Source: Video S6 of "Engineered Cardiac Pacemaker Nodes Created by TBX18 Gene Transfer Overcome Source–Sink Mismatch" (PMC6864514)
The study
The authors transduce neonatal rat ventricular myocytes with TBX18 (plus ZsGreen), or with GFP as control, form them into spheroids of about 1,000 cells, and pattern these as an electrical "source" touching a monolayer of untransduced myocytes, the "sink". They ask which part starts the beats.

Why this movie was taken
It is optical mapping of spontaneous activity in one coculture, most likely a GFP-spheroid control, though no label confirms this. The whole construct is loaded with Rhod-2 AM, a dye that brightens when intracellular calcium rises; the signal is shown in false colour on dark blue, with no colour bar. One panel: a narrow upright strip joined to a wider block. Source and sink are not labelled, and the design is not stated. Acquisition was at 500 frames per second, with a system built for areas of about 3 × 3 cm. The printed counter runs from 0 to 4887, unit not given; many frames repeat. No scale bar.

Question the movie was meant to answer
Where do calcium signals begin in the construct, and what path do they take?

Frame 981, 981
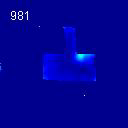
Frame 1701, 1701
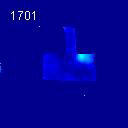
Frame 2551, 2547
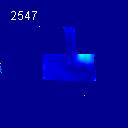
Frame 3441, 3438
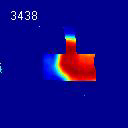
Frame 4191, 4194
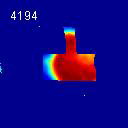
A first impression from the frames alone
The leading pacemaker site moves along the edge and broadens as the rhythm slows. Seen: at 279 and 981 the earliest rise is a compact spot beside the strip's base. At 1701 it has a brighter part near the strip and a weaker part further along. By 2547 and 2790 the patch is almost even, and at 3915 the high core lies midway along the edge. Over the same period the cycle lengthens from about 117 to 126 counts (measured in notes). Established: in the sinoatrial node, changes in rate often come with shifts of the leading site. Inference: an unmodified ventricular monolayer may show a node-like shift, with neighbouring oscillators coupled and leadership passing as their rates change. The lobed look at 1701 suggests a handover between neighbours as much as a sliding focus.

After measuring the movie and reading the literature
Starting point of heartbeats drifts along tissue edge
In one sheet of cultured rat heart cells filmed for 40 beats, the spot where each beat starts moved about one millimetre along the sheet's edge and widened, while the beat slowed by about 8% and the wave elsewhere in the tissue travelled roughly 20-25% faster.

Each of 40 beats in this one coculture begins in the wide block, at its upper edge to the right of the strip, and spreads in rings. By the mould drawings the block is the untransduced sink.

What speaks against the first reader comes first. Site and rate share a trend but not a beat-by-beat link: detrended, the correlation is -0.02. The movement is no single smooth drift: a plateau of ten beats, then a step and ramp, fits far better than a line or a pure switch, and the rhythm was already slowing during the plateau. No drift of this kind appears in the four other movies opened; s007 switches between two foci, and with a quickening rhythm.

The movement itself stands. The earliest point lies at x=80-81 in the first 14 of 14 beats and 85-86 in the last 13 of 13, about 1.1 mm apart. The far end trails the near end in the first 13 of 13 beats and leads it in the last 24 of 24. In 9 of 9 late beats the leading edge is wider than in any of the nine early ones (median 10 against 5 pixels). Four thresholds, Fourier timing, far-field arrival and a simulation of the coarse sampling agree. Motion of the specimen is the weakest-tested artefact.

I infer that neighbouring automatic sites along a free edge exchange leadership (60%). Late patches fire almost together, faster than a wave at 10 cm/s could cross them; yet two minima are not resolved. The cause is untested: there is no voltage, no drug, no temperature step, and tissue beyond the mask cannot be seen. 'Node-like' adds nothing measured.

Conduction also quickens, from 9.8 to 12.3 cm/s in the strip and 9.8 to 11.7 in the left arm, confirmed without thresholds and beyond the sampling error. A recovering resting potential could do this and slow automaticity too; that is inference.

The paper cites Video S6 and Fig. 6d as rotors 'in a circular manner'. If this is S6, what can be seen is focal: no phase singularity, against nine loops per frame in a synthetic rotor. Hidden reentry is not excluded.

The paper does not report the shift; Figures 3, 5, 6 and 7 were opened. The nearest work is PMC4452796, changing calcium initiation sites in the same cells, with PMC9541716 for edge origins and takeover. What remains new is the form of the shift and its company with faster conduction, in one preparation: a modest new case of a known behaviour.

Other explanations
1) A slow general change of excitability (resting potential, light, dye, temperature) as the sole cause of the shift, 18%. For: conduction rises about 20-25% while rate falls 8%, by two timing methods. Against: a step near beat 10 is not what a smooth change alone would give. It may also be the driver behind the best explanation. Simple cooling is disfavoured, since it would be expected to slow conduction (established knowledge).
2) Hidden micro-reentry or meandering rotor, the paper's label, 13%. For: fast regular rhythm (about 257 to 237/min at 2 ms per count), and the paper's statement. Against: 0 phase-singular loops per frame in the block, while a synthetic rotor gave 9; activation fills only 40-47 of 117-126 counts; a 234 ms circuit at 10 cm/s needs about 2.4 cm. Reentry below resolution or outside the mask is not excluded.
3) Changing exit from a fixed source under or beyond the masked edge, 7%. Untestable here.
4) Artefact of sampling phase, colour scale, rise shape or motion, 2%. Against: four thresholds, Fourier timing, simulation, far-field timing. Motion is the least well tested.

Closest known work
Nearest: PMC4452796 (Boudreau-Beland 2015; opened, passages read). Same cells, calcium mapping, spontaneous activity; initiation sites change within 30 s recordings (mean 1.3 sites on glass, 2.8 on PDMS), reentry near 255 ms on glass. It counts sites; no gradual drift or widening in the passages read.
PMC9541716 (2022; opened, passages read): murine ventricular cultures on electrode arrays; activity starts at the edge and its origin switches often, explained by another region taking over when the leader slows. Same mechanism; focus could not be located exactly and changes were switches.
PMC8920264 and PMC9135279 (opened, passages read): pacemaker translocations in cardiomyocyte cultures on arrays.
PMC7770336 (opened, passages read): rat and human sinoatrial tissue jumps between two regions with rate and does not slide.
PMC4244803, PMC5877903, PMC8178324, PMC5684290: search results only, not opened.
Left as new: the combination, in one recording, of a plateau, a step and then a slow drift of about 1 mm in all with doubling of the leading edge, and conduction rising as the rhythm slows.

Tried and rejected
Site tied to cycle length beat by beat: gone after detrending. One smooth drift, or one pure switch: both fit worse than plateau, step and ramp. Two discrete minima: not seen. Beat-to-beat alternation in mid-movie: aliasing at about 13.5 images per cycle. Conduction rise as a sampling artefact: rejected by simulation and Fourier timing. Rotor: no singularity, with positive control. Gradual drift in other movies: 0 of 4. Saturation: about 1% of values in the analysed crop at or above index 250.

